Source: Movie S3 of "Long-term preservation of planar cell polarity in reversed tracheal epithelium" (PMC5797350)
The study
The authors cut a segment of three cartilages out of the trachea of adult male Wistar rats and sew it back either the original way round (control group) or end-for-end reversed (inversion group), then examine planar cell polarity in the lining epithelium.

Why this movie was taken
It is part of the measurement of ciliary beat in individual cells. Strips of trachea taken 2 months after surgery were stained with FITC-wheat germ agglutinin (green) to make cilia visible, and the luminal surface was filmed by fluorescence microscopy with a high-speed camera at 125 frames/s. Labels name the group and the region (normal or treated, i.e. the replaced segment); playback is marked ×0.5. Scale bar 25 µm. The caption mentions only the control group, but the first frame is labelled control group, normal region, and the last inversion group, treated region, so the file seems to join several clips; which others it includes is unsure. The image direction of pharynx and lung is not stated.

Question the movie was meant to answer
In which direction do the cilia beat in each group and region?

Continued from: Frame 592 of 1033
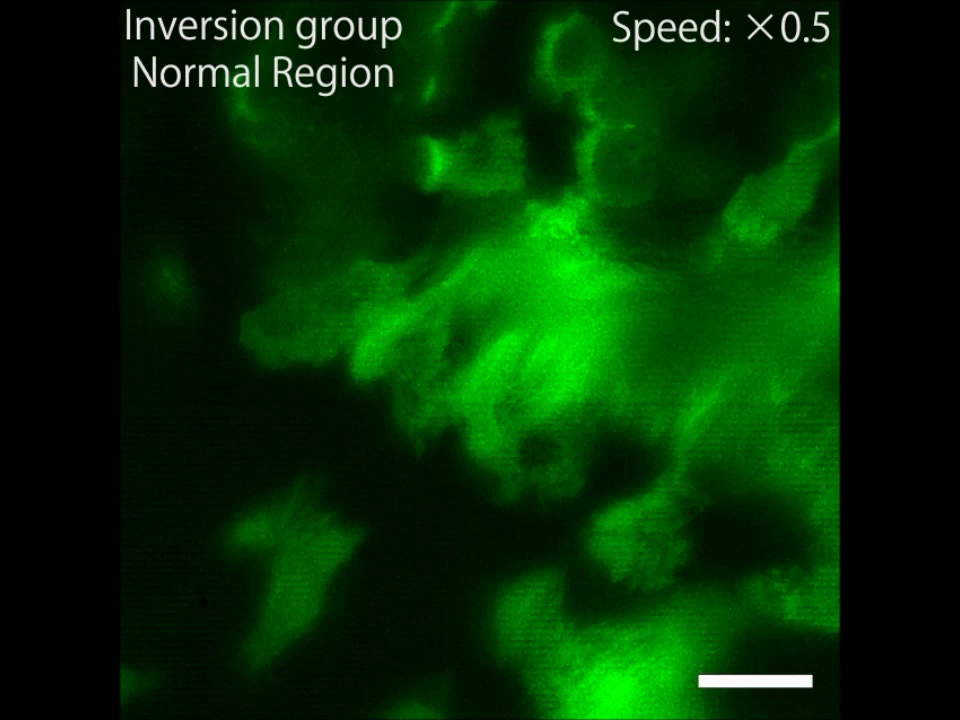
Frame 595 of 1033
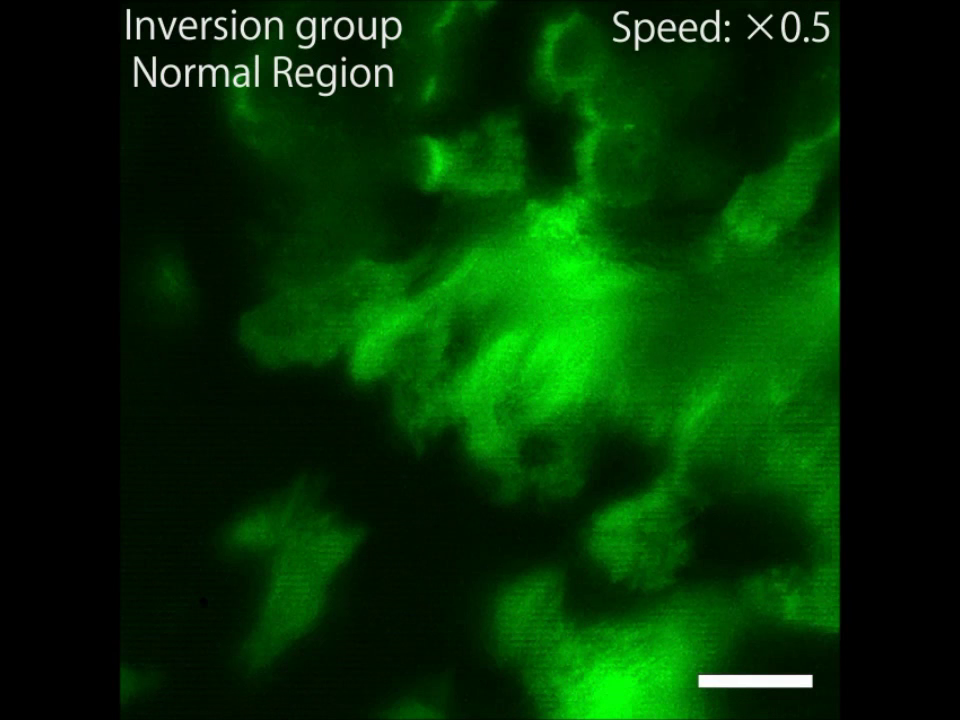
The ciliated cells of this unreplaced lining in the inversion group show no measurable movement: the WGA-stained fringe, the oblique streaks in the central island and the rims around the unciliated cells all keep the same shape and place. These three movie frames cover about 24 ms if each is one camera frame, and about 60 ms if each stands for 20 ms, as half-speed playback at 25 frames/s would give. At 10 beats a second that is a quarter to over half of a beat, so actively beating tufts should have changed somewhere. Even the fine grain looks nearly the same, as it did at the opening of the first clip, so this clip probably opens on a held or repeated image, and the stillness should not be read as arrested cilia.

The interval therefore cannot tell whether the long streaks are bundles of aligned cilia or strands of mucus, since both would look fixed in a held image. Beating in this region, and its direction, still have to be shown.

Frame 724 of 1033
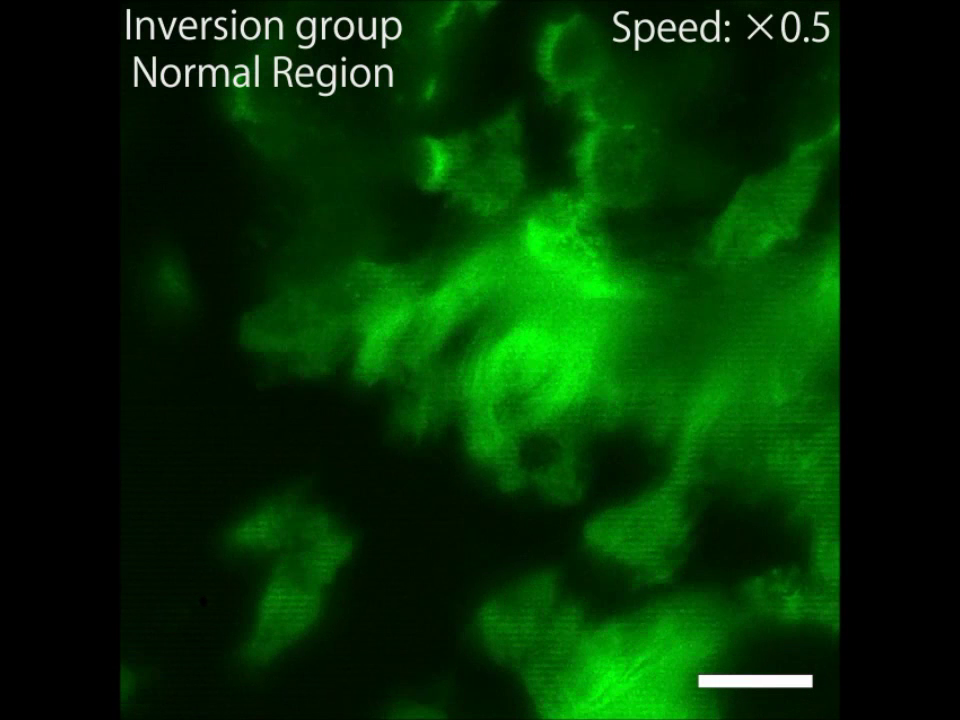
The ciliated cells of this unreplaced lining are beating, which confirms that the stillness at the clip's start was not ciliary arrest. Their WGA-stained fringes change shape while the rimmed, probably non-ciliated cells keep their places. The isolated patch goes from toothed to hook-shaped, the blunt tuft bordering the dark cells becomes pointed, and the four-sided patch sags along one edge. In the central island, straight oblique streaks blur, return and finally curve into arcs. Streaks that re-form within the same island favour bundles of bending cilia over mucus strands, though tethered mucus could be tugged along. The arcs may be cilia bent partway through a stroke.

Focus also drifts: fine puncta on the unciliated cells appear as a small dark cell at the island's edge blurs, then vanish as it sharpens. They are probably apical glycoproteins or microvilli coming into focus, not new secretion.

These views are probably two or three beats apart, so stroke direction stays unresolved.

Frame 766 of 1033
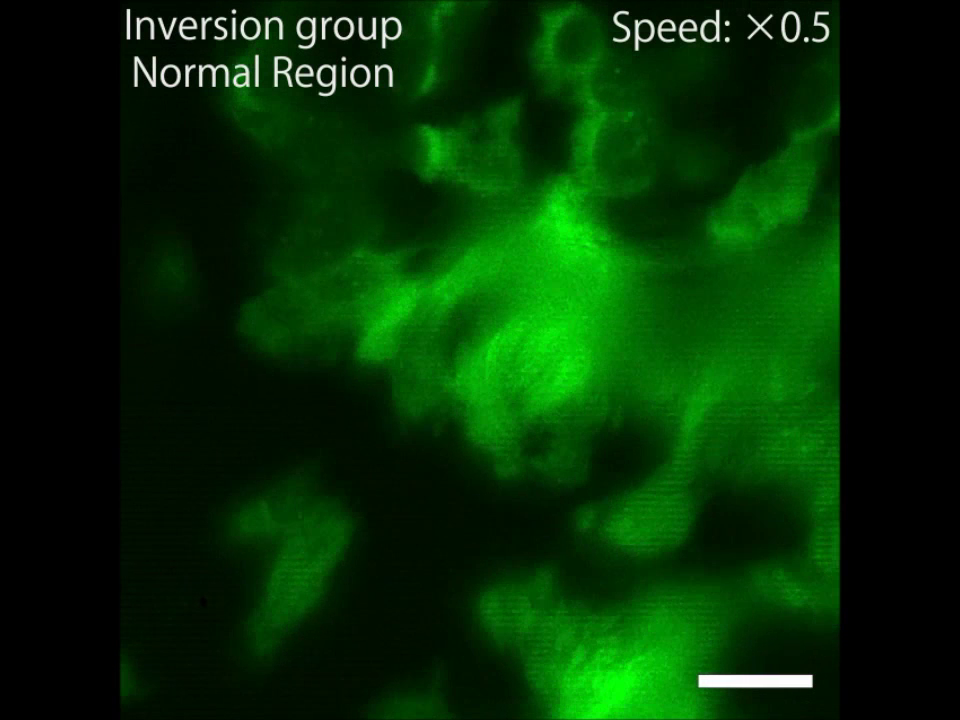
The ciliated cells of this unreplaced lining keep beating over a fixed mosaic of neighbours. The blunt tuft beside the dark cells is joined to the main island by a WGA-stained strand, which breaks into oblique streaks, re-forms, changes again and is present at the end. Such recurrence fits cilia swinging in and out of one position. The tufts here repeat about every seven to eight movie frames, so the 42 frames of this interval hold roughly six beats. That is about 7 a second if each frame stands for 20 ms, or 17 if each were one camera frame.

The curved band in the central island persists around a small dim spot through several views before blurring. I called it cilia caught mid-stroke; it now looks more like cilia arranged around a small unciliated cell.

Near the end all patches shift together by about 2–3 µm as fine puncta and the small dark cell fade, so the strip has begun to move slightly and change depth. Stroke direction remains unresolved.

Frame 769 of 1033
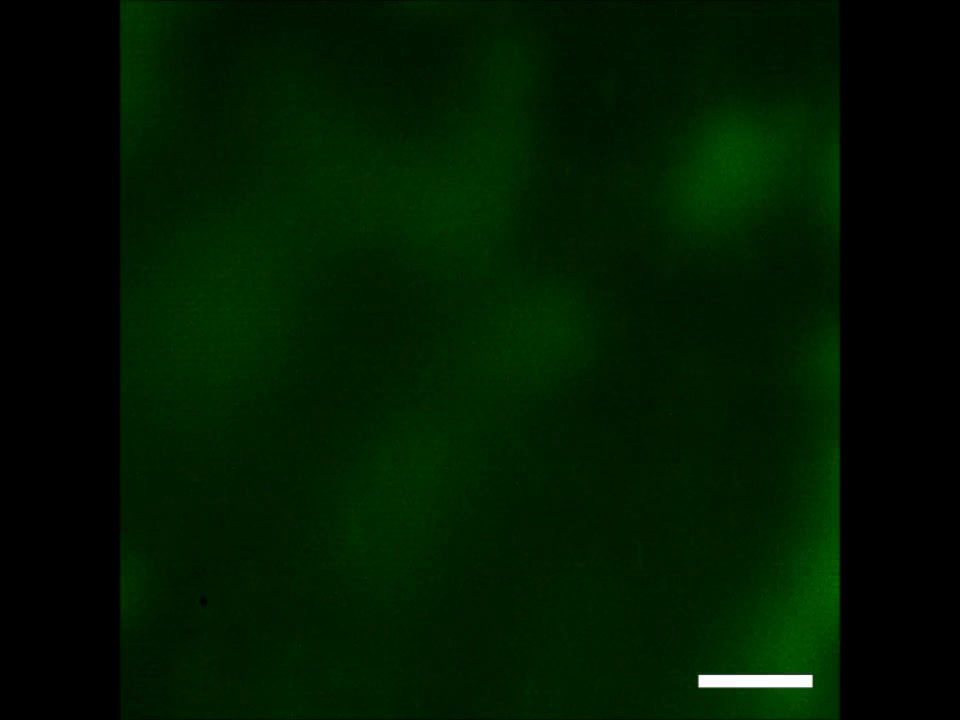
The ciliated cells of the unreplaced lining are still beating when their clip ends. In its last step the isolated patch goes from hook-shaped to two blocks, and the tuft beside the dark cells narrows while its strand to the main island persists. The whole field also shifts by about 3–4 µm, faster than just before, so the tissue is now moving and only these changes of shape suggest ciliary bending. The fine puncta reappear sharply on unciliated cells as the small dark cell at the island's edge becomes indistinct. Their return supports fixed surface features that come in and out of view with depth, or perhaps as overlying cilia sweep aside, rather than secretion.

That growing shift is probably the start of a move along the strip, because the next views are dim, defocused WGA-stained patches that barely differ from each other. Cilia were not lost: a different piece of lining lies under the objective, as in the control's traverse, though no label says so here. The patches may be ciliated islands out of focus or mucus, and beat direction cannot be read.

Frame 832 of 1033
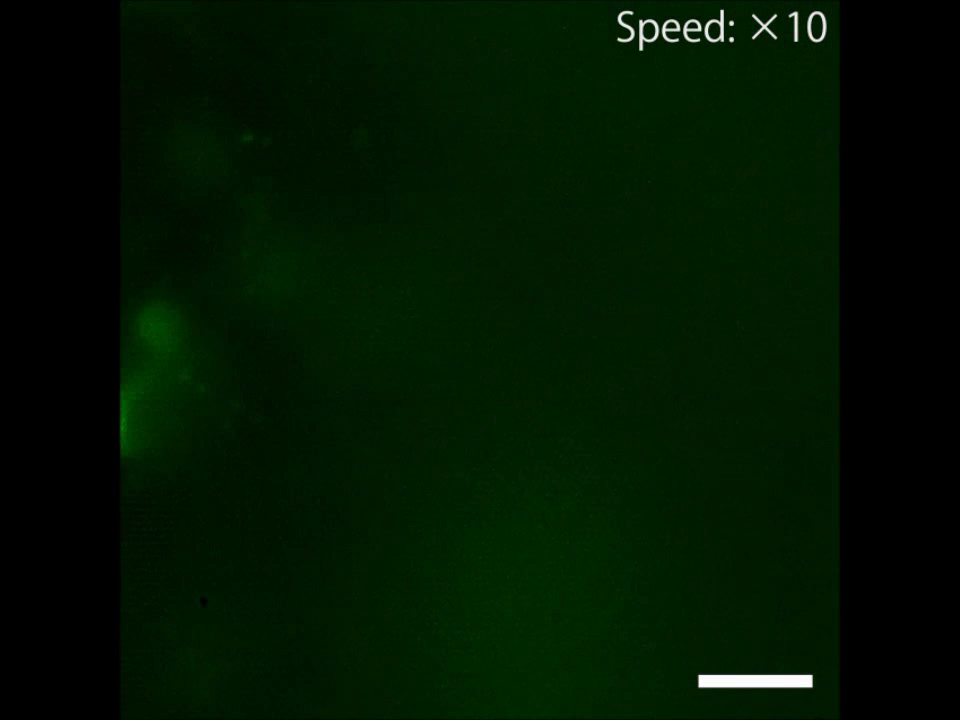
The ciliated lining is travelling under the objective again, now at a marked ×10. Early in the interval, group after group of WGA-stained patches shifts by about 50–55 µm between views with spacing kept, sharp and blurred ones alike, and some gain jagged outlines and surface texture as they come into focus. Such rigid movement shows patches fixed in a moving strip rather than mucus drifting at separate speeds.

Stained cells are again unevenly spread. Ragged patches 20–30 µm wide are followed by small blurred bodies, rimmed cells and a faint sheet of polygonal outlines, then by sharp-edged islands about 25–40 µm across, two nearly joined by a narrow neck. The ragged patches are probably ciliated, whereas sharp-edged ones could also be unciliated cells with stained tops, which this playback speed cannot separate. Fine horizontal lines in some patches are recording artefacts, not rows of cilia.

Stained patches then thin out until a nearly bare surface remains. As in the control traverse, this could be incompletely re-ciliated lining near a suture or tissue out of focus; its presence in both traverses would mean reversal alone need not explain it. Beat direction is unreadable here.

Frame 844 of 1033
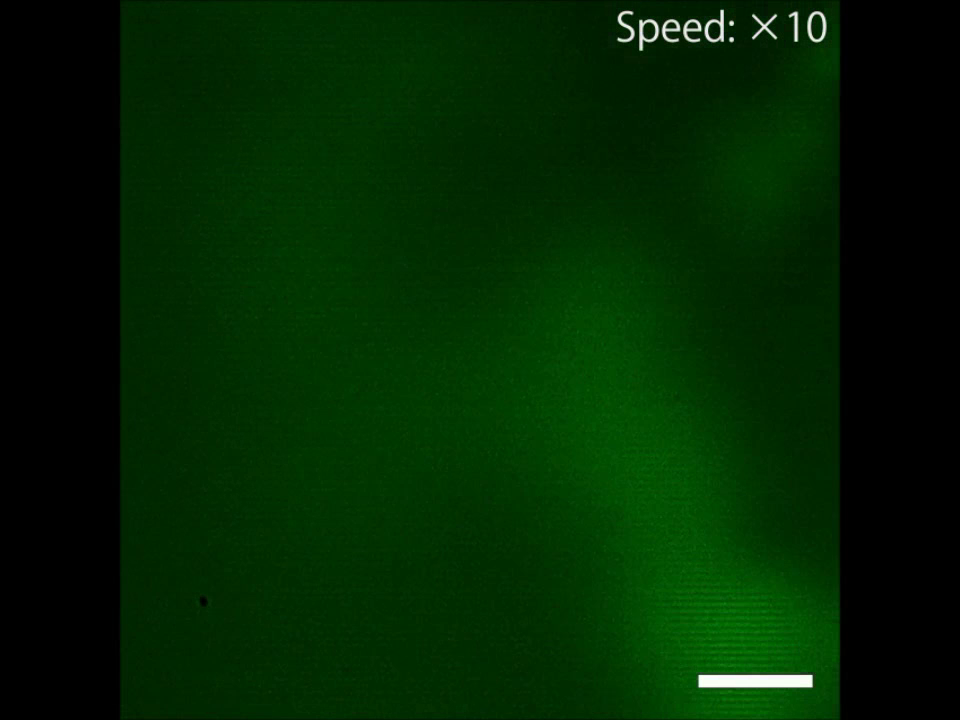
The lining passing under the objective is probably uneven in both ciliation and height. The nearly bare stretch was only a local gap: a row of WGA-stained patches follows, about 20–35 µm wide, some angular with sharp borders. Each is probably a few neighbouring cells, ciliated or merely stained at the surface, and a patch of about 8 µm attached to one by a narrow neck could be a single cell. One rounded patch has a brighter crescent along one side, perhaps cilia crowded or seen edge-on where the surface curves; a rounded mucus clump is possible.

These patches then give way to diffuse glow, and finally to a broad oblique band over 100 µm long with no cell borders. Its strong blur puts it well outside the focal plane, so it could be stained tissue on a fold or ridge, possibly near the suture, or a mucus strand. None of the patches can be followed between these views, so this stretch adds no firm evidence of strip movement, and beat direction remains unreadable.

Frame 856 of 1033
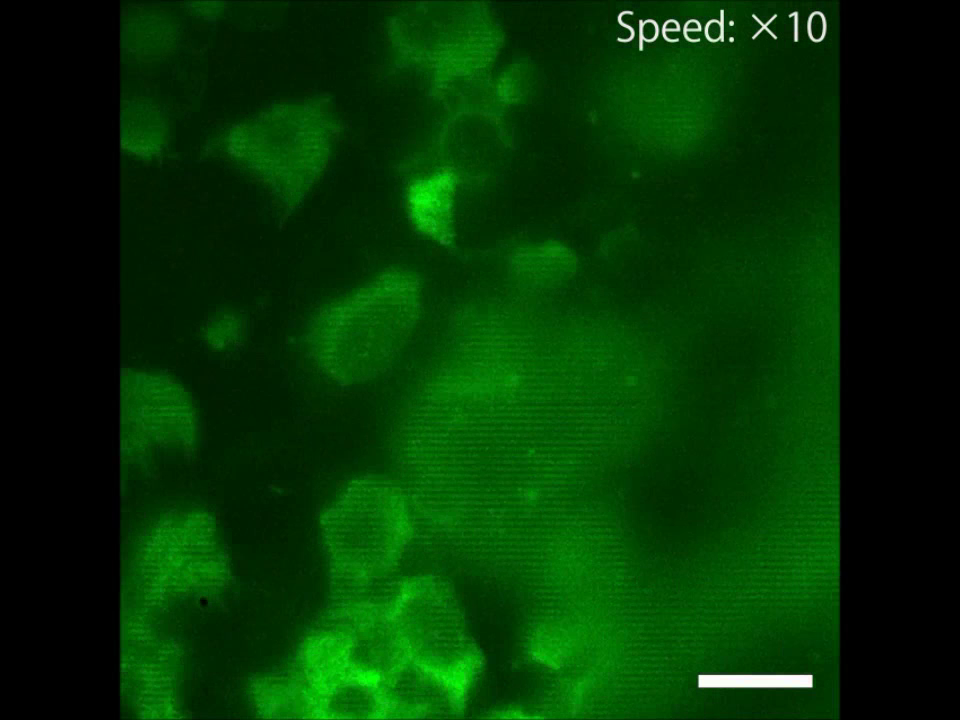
The lining itself is travelling under the objective. Late in the interval a triangular patch, a bright wedge, a round rimmed cell and a small oval tuft all shift by about 90 µm in the same direction and keep their spacing. A blurred patch moves with them, whereas mucus drifting at another height would probably have separated. This gives the firm link that the previous stretch lacked.

After the diffuse band, WGA-stained cells come into focus, first along a ragged border where the band lay, so the band was tissue rather than a mucus strand, and then as scattered, angular patches, probably single cells or small groups, ciliated or only surface-stained. The rimmed cell, about 15 µm wide, keeps its ring as it moves, so the ring is a stable feature. It is probably a non-ciliated cell with WGA-binding sugars or neighbouring cilia at its border. Farther along, staining forms a mesh around dark cells about 10 µm wide, suggesting a more continuous ciliated mosaic, perhaps beyond a poorly ciliated join.

A defocused mass over 50 µm wide beside the mesh could be raised tissue or mucus. The region is unlabelled, and beat direction remains unreadable.

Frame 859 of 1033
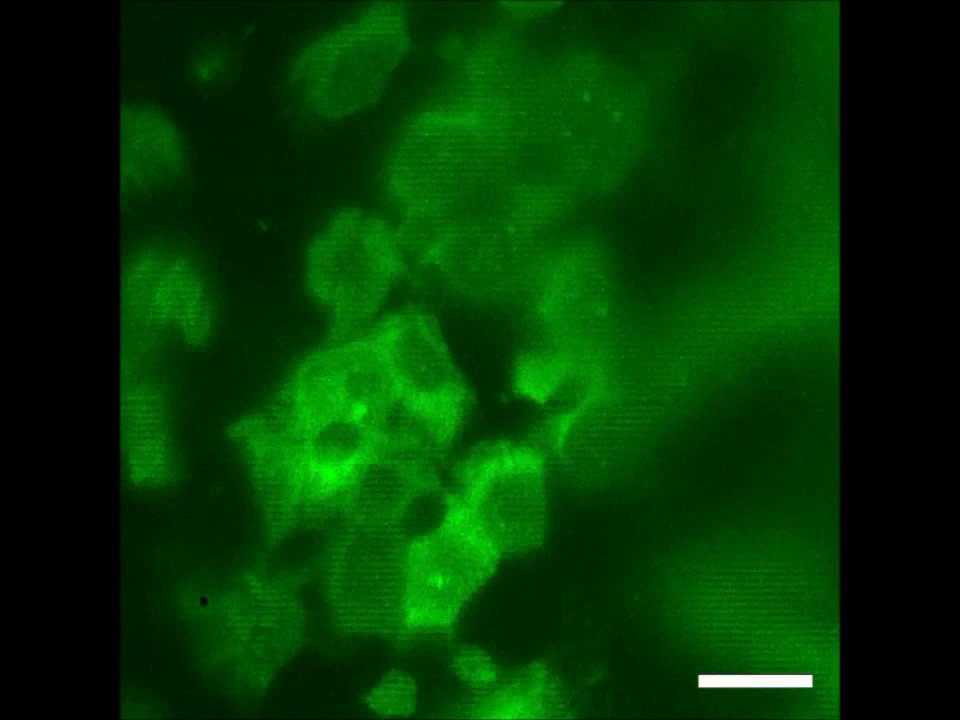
The same stretch of lining is still moving under the objective. Single tufts, rounded cell groups and the large blurred mass all shift by nearly 60 µm in the same direction with their spacing kept. Because the mass moves with them, it is attached to the tissue: probably a raised fold, although adherent mucus would move this way too.

The mesh comes fully into view as an irregular island of probable ciliated cells about 70 µm across, bordered by poorly stained surface and a few small tufts. My suggestion of a continuous ciliated mosaic beyond a join was therefore premature. Within it, WGA-poor round spots about 10 µm wide keep their borders and are probably unciliated, perhaps secretory, cells between ciliated neighbours. The bright areas between these borders change, which could reflect beating or focus.

One angular, dim-centred cell or cell group has a bright band along only one side, perhaps cilia lying over its margin or a neighbour's tuft. Such asymmetry in a single view cannot give beat direction.

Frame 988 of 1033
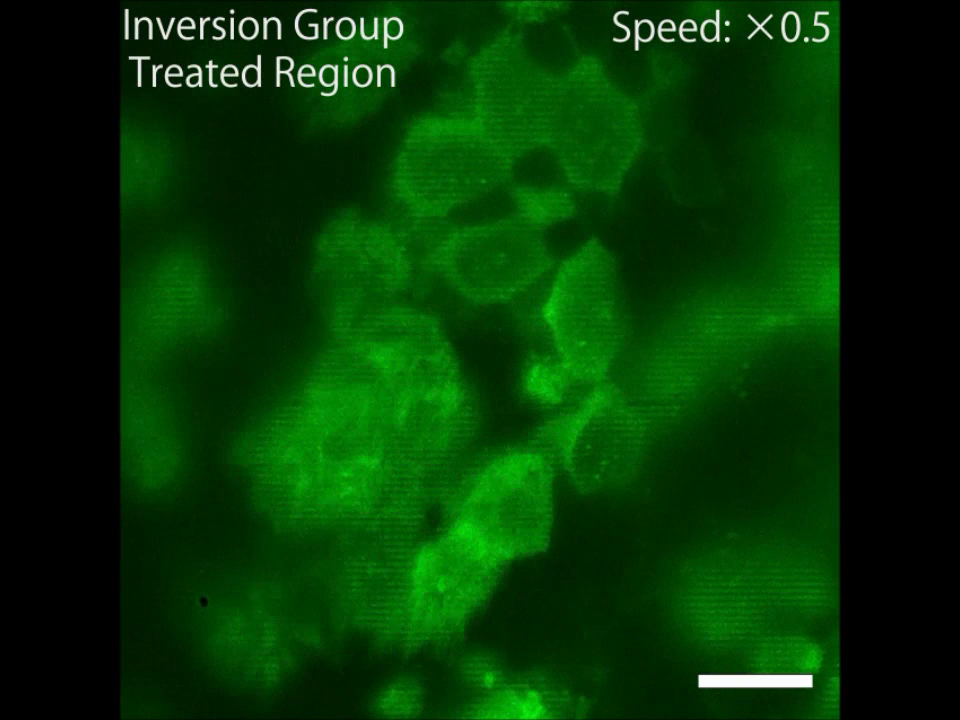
The reversed segment carries beating cilia two months after surgery. The label identifies the island reached at the end of the traverse as treated lining, so the ×10 clip does lead into the graft. Cell borders stay nearly fixed, while streaks about 8–10 µm long fan out, curve into arcs and blur within the island. On the angular cell, the one-sided bright band broadens over the dim centre and changes shape, supporting cilia sweeping across its surface.

The blurred mass beside the island resolves into polygonal cells, so at least that part is epithelium rather than mucus. These cells, some nearly 20 µm wide, have smooth, WGA-stained borders and barely change, so they are probably unciliated or poorly ciliated. Dark spots in the island soften as focus shifts.

In one view, streaks in adjacent parts of the island point differently. This could reflect mismatched polarity, but also different beat phases. Samples roughly two beats apart leave stroke direction unresolved.

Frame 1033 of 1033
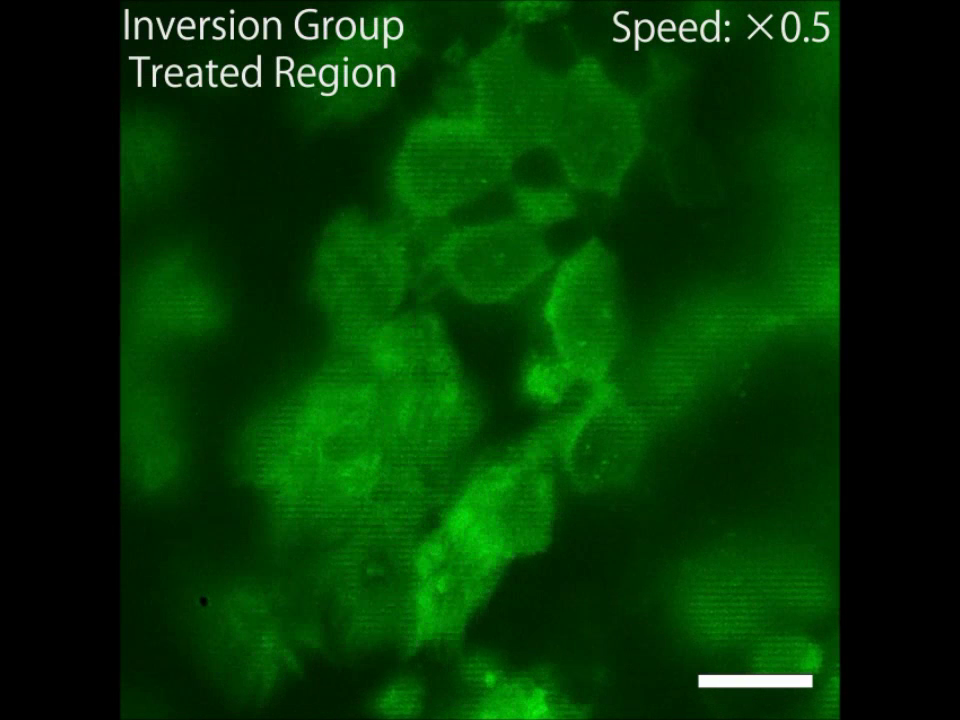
The ciliated cells of the reversed segment beat until the movie ends, so their motility is preserved two months after inversion. Polygonal neighbours and round dark spots stay fixed while the large island changes from bright clumps to a smooth sheet, then fine arcs and clumps again. The arcs briefly form one continuous fan, which weakens my suggestion of mismatched polarity, although curved cilia or different beat phases could look similar.

On the angular cell, the WGA-stained band breaks into spots and re-forms. At the end a stained strand bridges the gap to the rimmed neighbour, probably cilia swung across that border. A small ring-like feature beside this cell comes and goes, perhaps a cell apex covered by passing cilia.

The island and the angular cell repeat about every six to seven frames, close to 8 beats a second if each frame stands for 20 ms, similar to the unreplaced lining of this animal. The polygonal cells lack this rhythm. Views about seven frames apart are roughly one beat apart, so apparent direction in them could be aliased. The movie shows beating in both regions of both groups; whether reversed cells kept their original polarity or adopted the host's needs consecutive frames and a known pharynx–lung axis.

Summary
Dynein-driven bending keeps the WGA-stained ciliary fringes moving while the cells beneath them stay in a stable mosaic with unciliated neighbours. In other work, core polarity proteins align basal bodies and so set stroke direction; neither is labelled here.

The control's unreplaced lining beats until about frame 213. A ×10 traverse (about 217–375) then carries the strip past patchy, partly defocused lining, with no tuft discernible near 293–309. The control graft follows from about 377, creeps until about 499, then lies still, and beats until 591. The inversion group's unreplaced lining opens on a held image at 592 and beats until 767. A second traverse (769–859) leads into the reversed segment, which beats until 1033.

The main beat period is about 4.6 movie frames in control normal lining, 4.4 in the control graft, 7–7.5 in the inversion group's normal lining and 6.5 in its reversed segment. With 20 ms per frame, which half-speed playback at 25 frames/s would give, these are about 11, 11, 7 and 8 beats a second. The inversion values come from alternate frames, so faster aliases are not excluded.

Cilia are therefore present and motile in both grafts at two months. Whether they survived or regrew is not shown.

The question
Beat direction cannot be read from this movie in any group or region. It shows that cilia beat in all four: control normal (1–213), control treated (377–591), inversion normal (595–767) and inversion treated (861–1033). Oblique streaks and the fan of arcs just before 1033 suggest locally shared axes, but an axis or a rhythm cannot tell the effective stroke from the recovery stroke, and the pharynx–lung axis is unmarked. Each traverse links normal and treated lining, apparently without rotation, so directions could be compared within an animal. The study's microsphere movies point to an answer for transport: in the control, beads run the same way over normal and replaced lining, whereas in the inversion group they run in opposite directions. If the strip was not rotated, that favours reversed cells keeping their original polarity, but stroke direction itself is not shown here.

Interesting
1. Some WGA-stained cells do not beat: the large polygonal cells of the reversed segment, the pentagonal and compact patches of the control graft, and the isolated body in the control's normal lining. Their beat-rate fluctuation is about 2% or less, against roughly 4–11% in beating patches. Their stillness is secure, their identity is not; they may be secretory cells, flattened repair cells or cells with immotile cilia. Because they occur in both groups, reversal need not explain them. Acetylated tubulin, SCGB1A1, MUC5AC and keratin 5 staining after filming could identify them.

2. Both traverses cross stretches with little visible staining (around 293–309, and 825–835). Slow re-ciliation at the sutures is possible, but defocus is equally plausible. Tiled z-stacks with FOXJ1 and acetylated tubulin, registered to the sutures at several times after surgery, would separate these.

3. Each graft beats at nearly the rate of its own host's normal lining, while the two animals appear to differ. This suggests that grafting and reversal hardly change beat rate, and that temperature or stain dose may differ between recordings; WGA alone lowered beat frequency by about 15% in mouse trachea (PMC7468155). One animal per group limits confidence. Full-rate recordings at fixed temperature in several animals would test it.

